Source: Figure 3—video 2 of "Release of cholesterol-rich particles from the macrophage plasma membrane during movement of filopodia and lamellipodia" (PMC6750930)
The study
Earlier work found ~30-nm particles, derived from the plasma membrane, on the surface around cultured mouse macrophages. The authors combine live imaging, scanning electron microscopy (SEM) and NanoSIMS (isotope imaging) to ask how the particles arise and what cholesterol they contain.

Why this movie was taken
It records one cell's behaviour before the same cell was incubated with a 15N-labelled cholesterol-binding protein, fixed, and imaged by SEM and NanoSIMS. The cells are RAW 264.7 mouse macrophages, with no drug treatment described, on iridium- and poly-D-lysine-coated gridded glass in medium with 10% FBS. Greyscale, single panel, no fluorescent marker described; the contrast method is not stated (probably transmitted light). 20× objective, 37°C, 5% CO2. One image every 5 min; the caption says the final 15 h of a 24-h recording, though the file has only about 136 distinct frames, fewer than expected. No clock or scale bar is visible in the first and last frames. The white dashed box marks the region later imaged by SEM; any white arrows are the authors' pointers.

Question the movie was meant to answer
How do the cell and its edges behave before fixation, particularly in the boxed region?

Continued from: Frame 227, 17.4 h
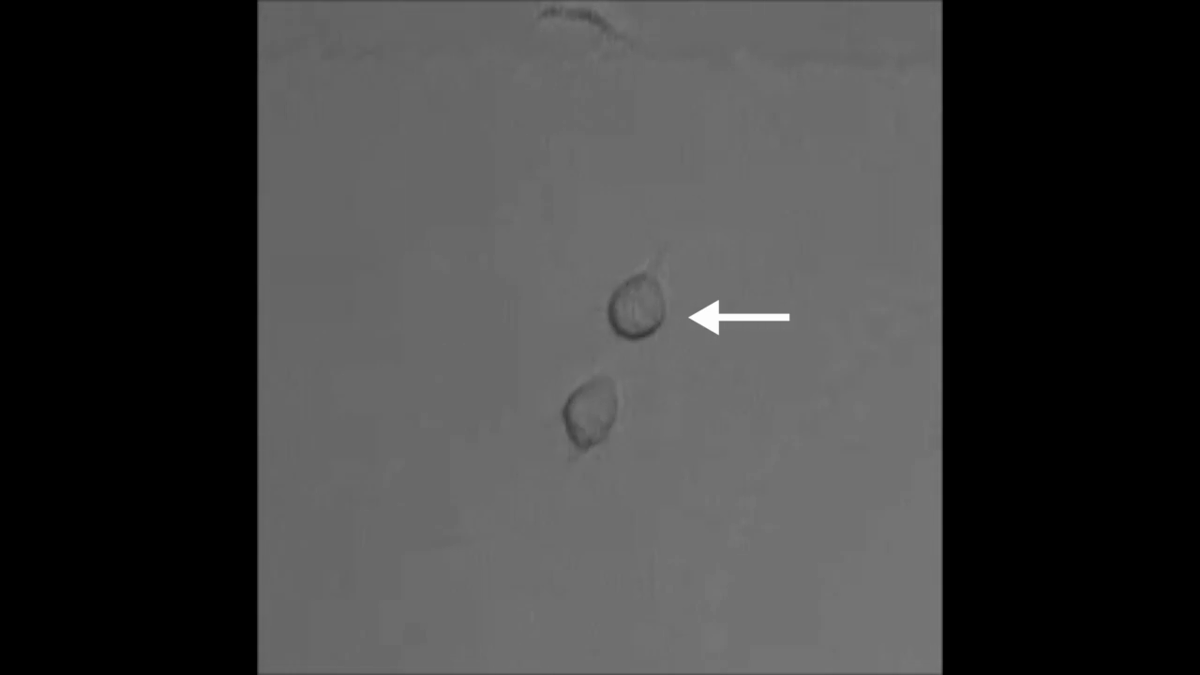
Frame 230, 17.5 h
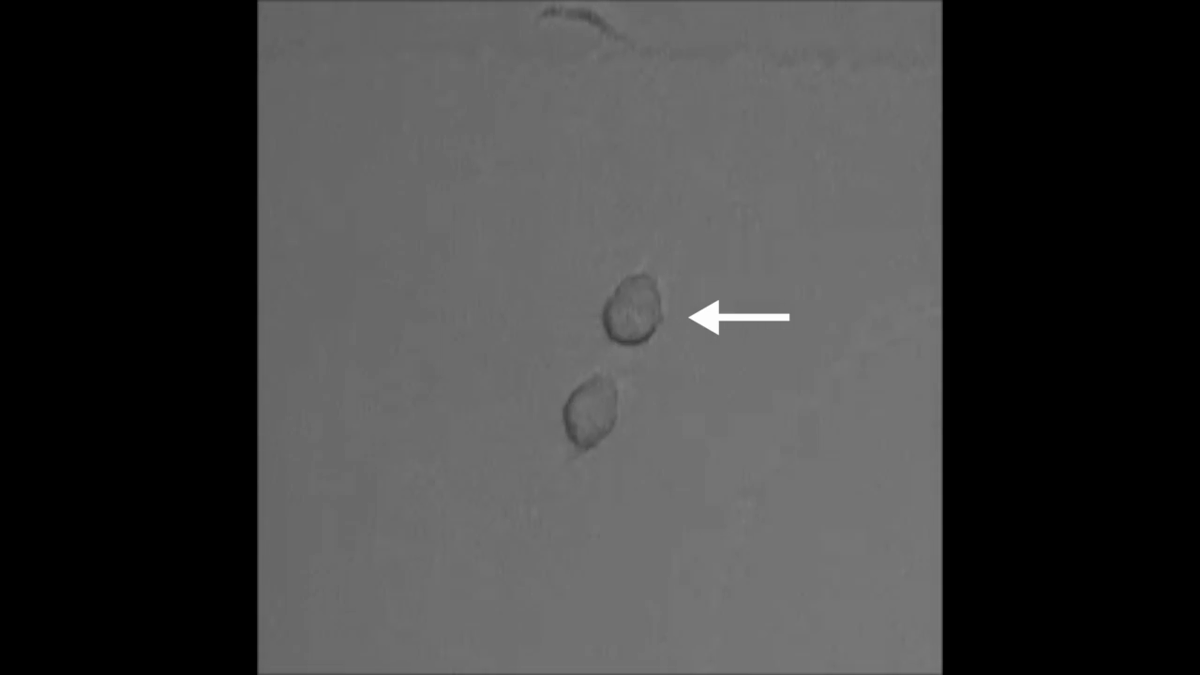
The arrowed daughter appears to lose its last visible hold toward the grid line and settles slightly back toward its sister. The faint strand that still projected at 17.4 h can no longer be followed at 17.5 h. The body's far edge moves a little toward the sister while its grid-line edge stays almost in place, so the cell becomes slightly oval. Release of a tether under myosin II tension would allow this small recoil, but one step is too short to call it migration. The strand was near the detection limit, so it may have been reabsorbed, have broken, or still lie on the glass unseen.

The cell's outline also becomes less even, with a small bump on the arrow-side flank, perhaps a bleb or ruffle. The other daughter barely moves and keeps only a faint point at its outer pole. The gap between the daughters narrows slightly, so their drift apart is not steady.

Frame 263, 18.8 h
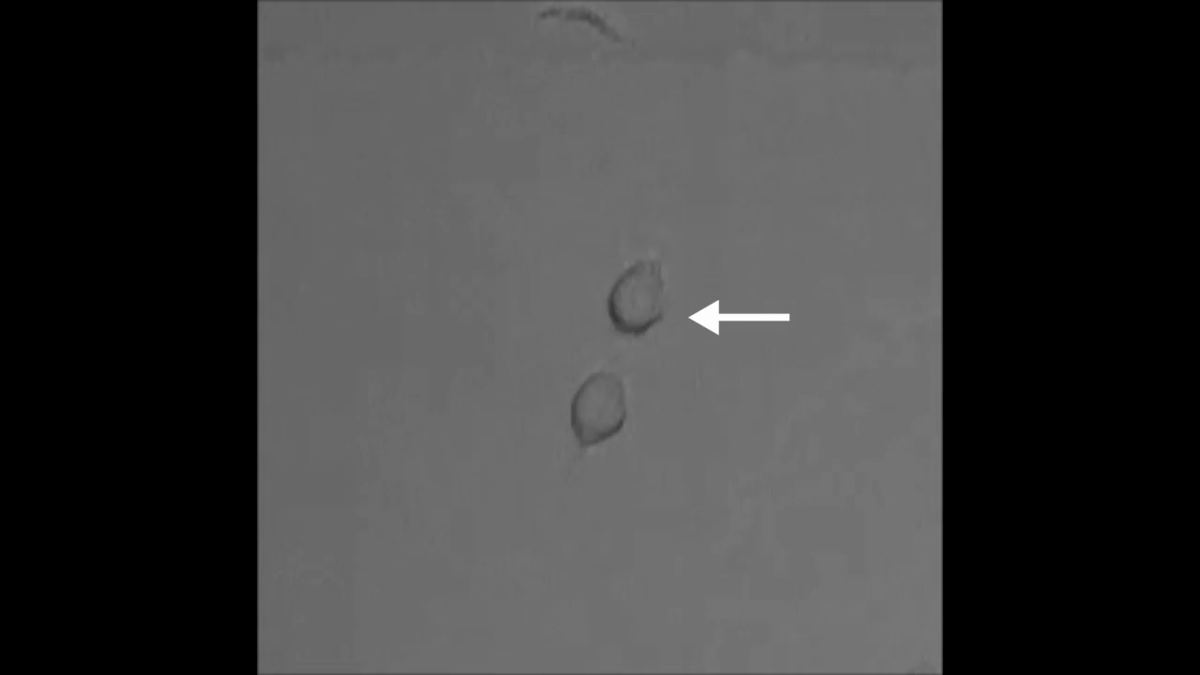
The arrowed daughter keeps testing new contacts without committing to one. It is round at about 17.6 h and by 17.9–18.0 h has a tapered process toward the grid line; at 18.1 h a small flap shows on the flank away from the arrow, gone at 18.2 h. At 18.3 h a dark patch stands off its grid-line end with no visible link. By 18.4 h the patch is gone and the cell has a knob at that end and a ragged flap on its sister-facing flank, both withdrawn at 18.5 h. A patch stands off the grid-line end again at 18.6 h.

A patch that returns near one spot is best read as an adhesive foot on a process too thin to resolve, or cytoplasm held in an old tether, so my 17.5 h "last visible hold" was premature. A piece of shed membrane is possible, but the patch does not stay after the cell withdraws.

By 18.8 h this cell's arrow-side margin has faded and its grid-line end is ragged, while the opposite side stays dark. Probably branched actin is thinning that edge into a lamellipodium, though a local drop in cortical tension could look similar.

The other daughter blunts its outer pole by 17.9 h, then regrows a thin tail from 18.2 h that is longest at 18.4 h and a faint thread by 18.8 h, another weakly held cycle along the same axis.

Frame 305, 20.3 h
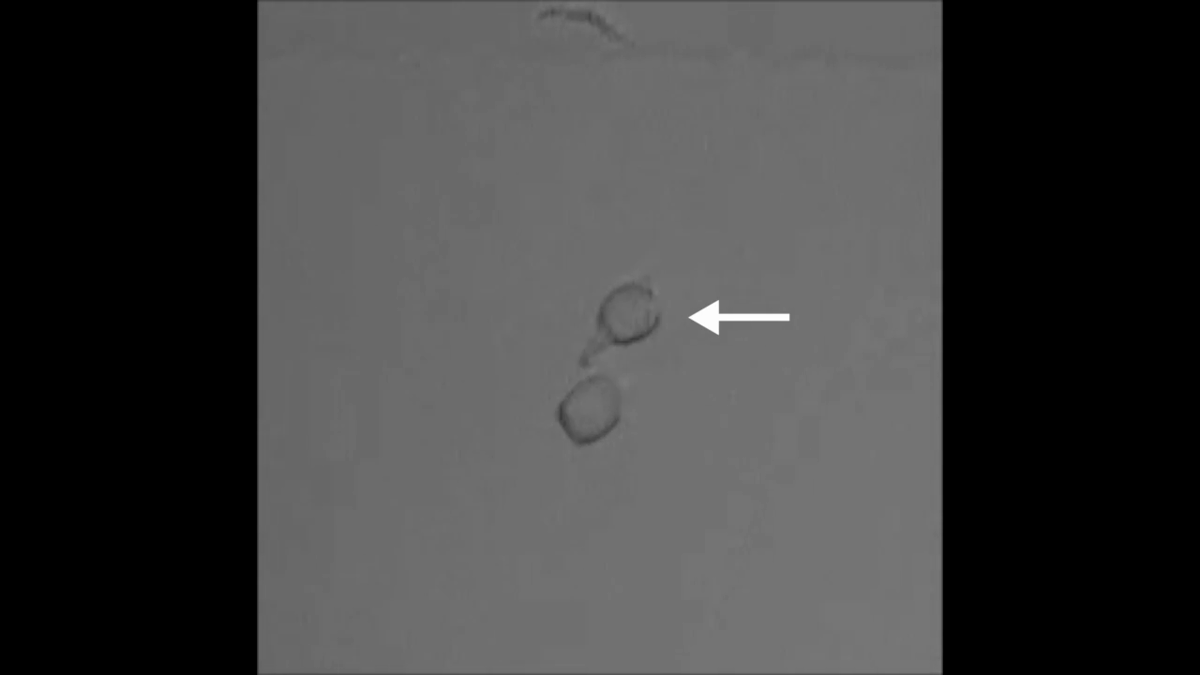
The arrowed daughter now alternates its protrusions between its two ends, so its front is still not fixed. It extends a tapered flap toward its sister by 19.0 h, then at 19.1 h shows a dark, forked foot beyond its grid-line end, on the track that its own and its mother's processes used before. That foot is reduced to a ragged tuft by 19.2–19.3 h. The cell tapers toward its sister again at 19.5 h and shows another small foot at the grid-line end at 19.8 h. Competing Rac-driven actin sites, each withdrawn by myosin II, would explain this. The thin margin of 18.8 h is dark again by 19.0 h, so it did not become a lasting lamellipodium.

From 20.1 h this cell sends a thin process toward its sister, with a dark knob at its tip by 20.2 h. By 20.3 h the process is broader at its base and the body has shifted slightly that way. The tip stops just short of the sister. Reuse of membrane left along the old bridge path is possible, but fresh protrusion is as likely.

The other daughter has a long outer tail at 19.3–19.5 h and loses it by about 19.6 h, then puts out a small foot on one flank at 20.0–20.1 h and withdraws it. Its tail site is a candidate for shed membrane, though none is visible.

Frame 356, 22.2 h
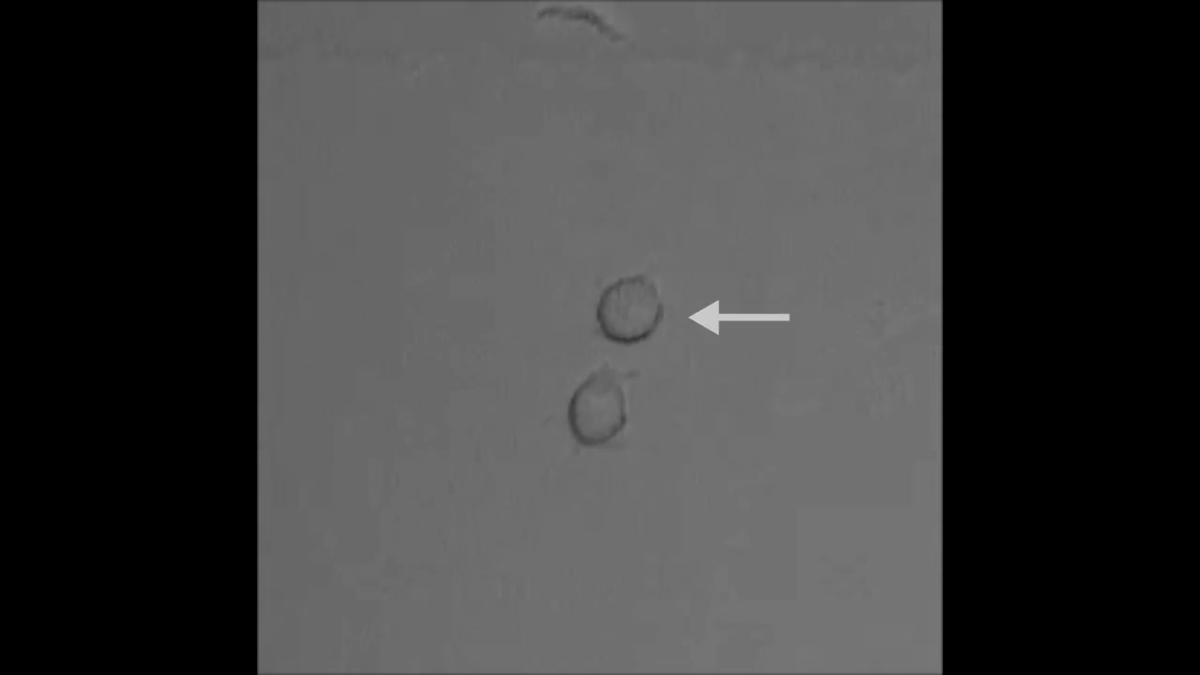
The arrowed daughter briefly spreads toward its sister, then abandons that direction, and its sister begins to probe the gap between them. At 20.4 h the base of the arrowed cell's long process widens into a pale sheet and its tip comes up against the sister's margin, though contact cannot be confirmed. By 20.5 h the process is gone and most of the outline is ragged, as if by ruffles or blebs. At 20.6 h the cell carries two short horns at its grid-line end and only a blunt corner toward the sister. This looks like branched-actin spreading that fails to anchor and is pulled back by myosin II while other sites compete.

The sister-facing process returns only as a short knobbed stub at 20.9 h and a small side flap at 21.5–21.6 h. At the grid-line end a faint strand or tuft recurs until 21.9 h. By 22.2 h the body is nearly round.

The other daughter regrows its outer tail by 20.5 h, thins it to a thread by 20.9 h, and shows it again at 21.6 h before losing it by 21.9 h. Return to one track could reflect membrane or adhesions left there, or a stable polarity axis. Its gap-facing margin bulges faintly at 21.4 h and shows a fine streak beside it at 21.5 h. The streak is gone at 21.9 h, back at 22.0 h and clear at 22.2 h, when the margin is drawn out. This is probably a thin actin-driven protrusion tried repeatedly at one place. No detached membrane can be confirmed.

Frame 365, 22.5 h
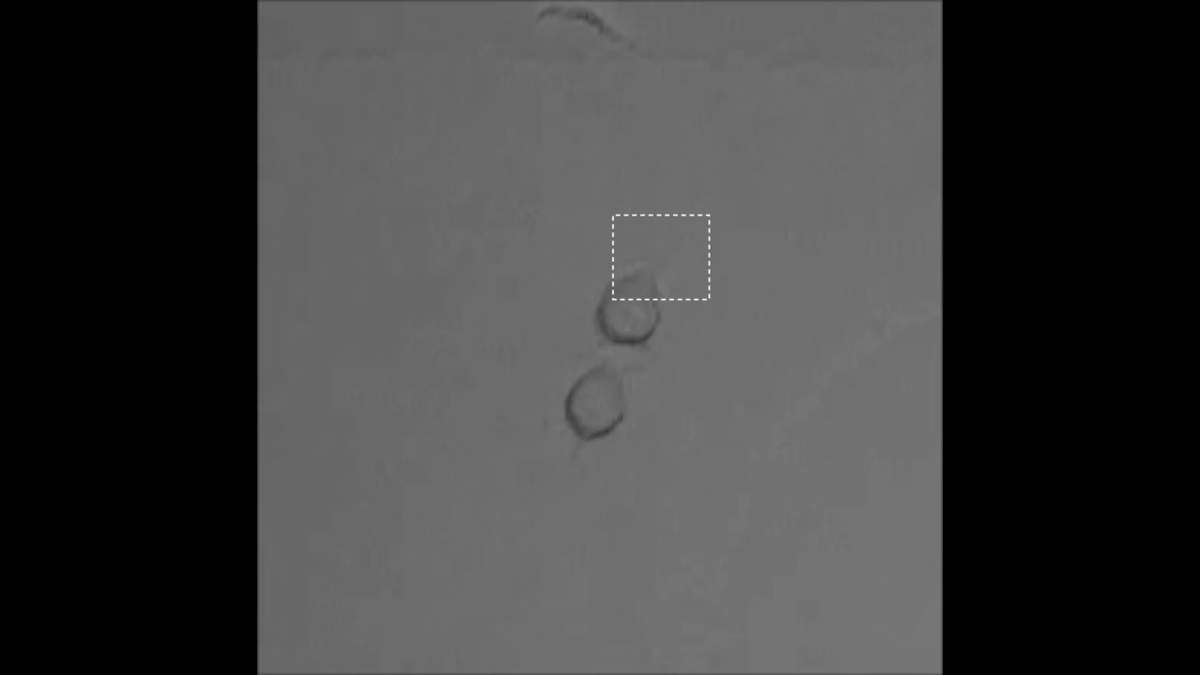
The arrowed daughter pushes a process toward the grid line and then replaces it with a broader, thinner margin, so the region chosen for SEM has just seen both advance and withdrawal. A faint thread at that end at 22.3 h becomes a tapering process by 22.4 h, when the arrow-side margin is also ragged. By 22.5 h the process is no longer visible, and the grid-line edge is pale and ragged. Branched actin spreading into a lamellipodium or ruffle while myosin II withdraws the spike would fit, though blebbing is possible.

The box spans this edge and the bare glass where the process lay, so particles there could mark membrane left by a retracted process; none can be resolved here.

The other daughter smooths its drawn-out margin by 22.3 h and regrows its outer tail, but the fine spike beside that margin stays through 22.5 h. The broad protrusion into the gap was therefore brief, while the thin one has lasted about half an hour, long for this pair; it may be anchored at its tip.

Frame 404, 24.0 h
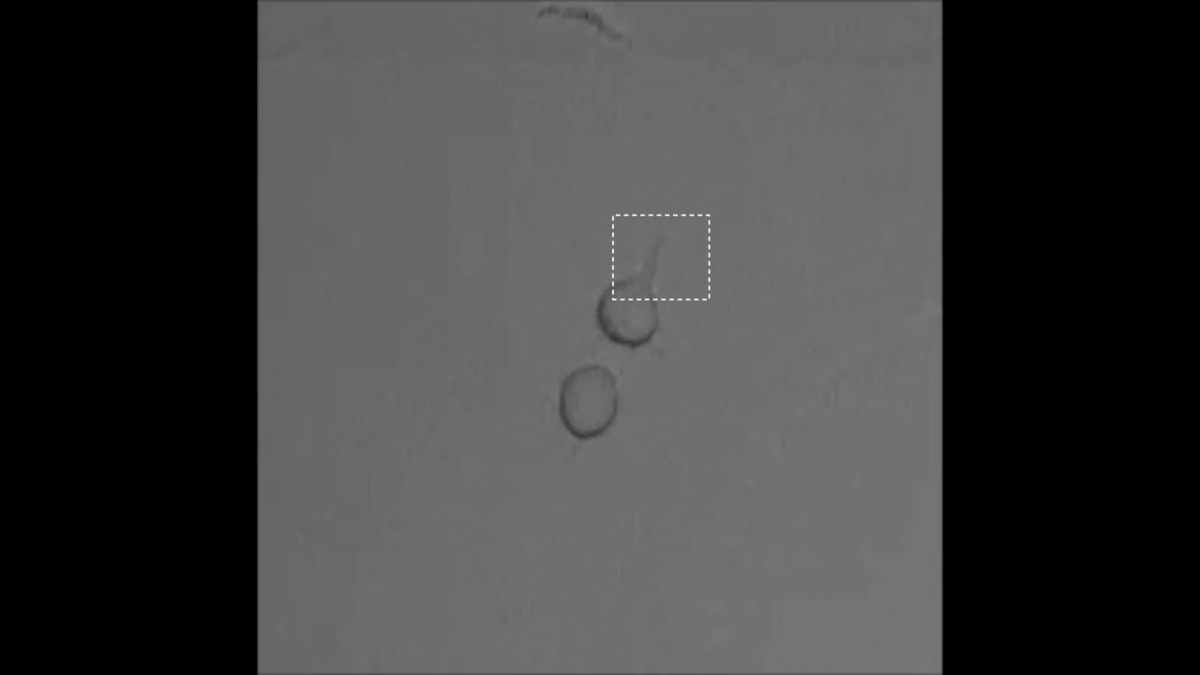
The arrowed daughter ends the recording by pushing a process into the boxed region, pulling it back and pushing it out again within minutes. The pale margin of 22.5 h is rounded and better defined by 22.8 h, so it did not become a stable lamellipodium. A short spike at the grid-line corner at 23.0–23.1 h, with a brief lobe on the sister-facing flank, thins to a thread by 23.2 h that is barely visible by 23.6 h. At 23.7 h a long process with a dark, widened tip crosses the box. At 23.9 h only a dark patch remains where the tip had stood, with no visible link to the cell. By 24.0 h a broad-based, tapering process again spans that spot.

The patch is the clearest sign in the movie of material staying on the glass as a process withdraws. It was probably an adhesive foot still joined by a thread too fine to resolve, which cytoplasm and actin then refilled, but brief detachment cannot be excluded. The body barely advances, so there is still no sustained migration.

The sister's spike into the gap is longest at 22.7 h, fades by 23.0 h and reappears faintly at 23.3–23.4 h and 23.7 h. Its outer tail is prominent at 23.0 h and almost gone by 24.0 h.

The cell was exposed to the cholesterol-binding protein before it was fixed, so an edge this restless may have moved again by then. The box holds repeatedly visited ground, which fits membrane shedding during withdrawal, but only SEM and NanoSIMS can show whether particles lie there.

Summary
A macrophage's edge is set by actin-driven protrusion, adhesion to the glass and actomyosin contraction. None of these molecules is labelled, so their roles here are inferred from shape. In the same study's drug movies, mouse peritoneal macrophages stay round without processes in latrunculin A, and the cell filmed in blebbistatin stays broadly spread, which supports those roles in general. At 9.0 h the cell was stretched between two processes. It remodelled both while its body barely moved. From 12.8 h the grid-line process was a strand with no visible link to the body; the other was withdrawn at 13.2–13.5 h. The rounded cell cleaved at about 13.7 h, so the rounding was mitotic. Early re-spreading failed by 14.4 h. The daughters separated at about 15.3 h, probably after abscission. Until 24.0 h each repeatedly extended and withdrew short-lived processes, mostly at its outer pole but also into the gap between them, without sustained migration. The arrowed daughter ended with a long process toward the grid line. Times are approximate: each of the 136 images is repeated about three times, and at 5 min apart they would span only about 11 h, so durations given here may be stretched by about a third.

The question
The movie answers this partly. The cell's edges advance and withdraw repeatedly, and the boxed ground is visited many times. The mother's process crosses it from 9.0 h and is a fading strand by 13.1 h. From 13.8 h the arrowed daughter's body or its grid-line pole overlaps the box edge, and its processes reach into the box at about 16.4, 18.3, 19.1, 22.4, 23.7 and 24.0 h. Between the last two visits, a dark patch stood alone where the tip had been. Particles there could therefore have been left by either the mother or the daughter. This history is compatible with membrane being left behind during withdrawal, but secretion is not excluded. The movie cannot resolve particles or show cholesterol; SEM and NanoSIMS must do that.

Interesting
1. The arrowed daughter's processes return again and again to the mother's track, within about a tenth of a cell diameter, across a division. Membrane or adhesions left on the glass may guide regrowth, or the polarity axis may persist. In other cells, daughters re-spread along retraction fibres into the mother's footprint [PMC7614879]. I am fairly sure of the overlap but not of its cause. Membrane-labelled cells on patterned glass, with remnants removed by laser, would test this.

2. Rounding for division removed the last long process within about half an hour, after the other had already thinned. Mitosis may therefore be a concentrated episode of membrane shedding. The withdrawal is clear; shedding is a guess. SEM of cells fixed just after rounding, compared with interphase cells and cells held in G2, would test it.

3. The daughters remained rounded and failed to hold extensions for about ten hours by the labelled clock. Weak adhesion, high cortical tension or stress from imaging could explain this. I am sure of the behaviour in this one pair, but not that it is typical; the study's other RAW movie shows round, paired cells beside elongated ones. Imaging many pairs with less light, labelling paxillin and actin, and mildly inhibiting myosin II would separate these causes.

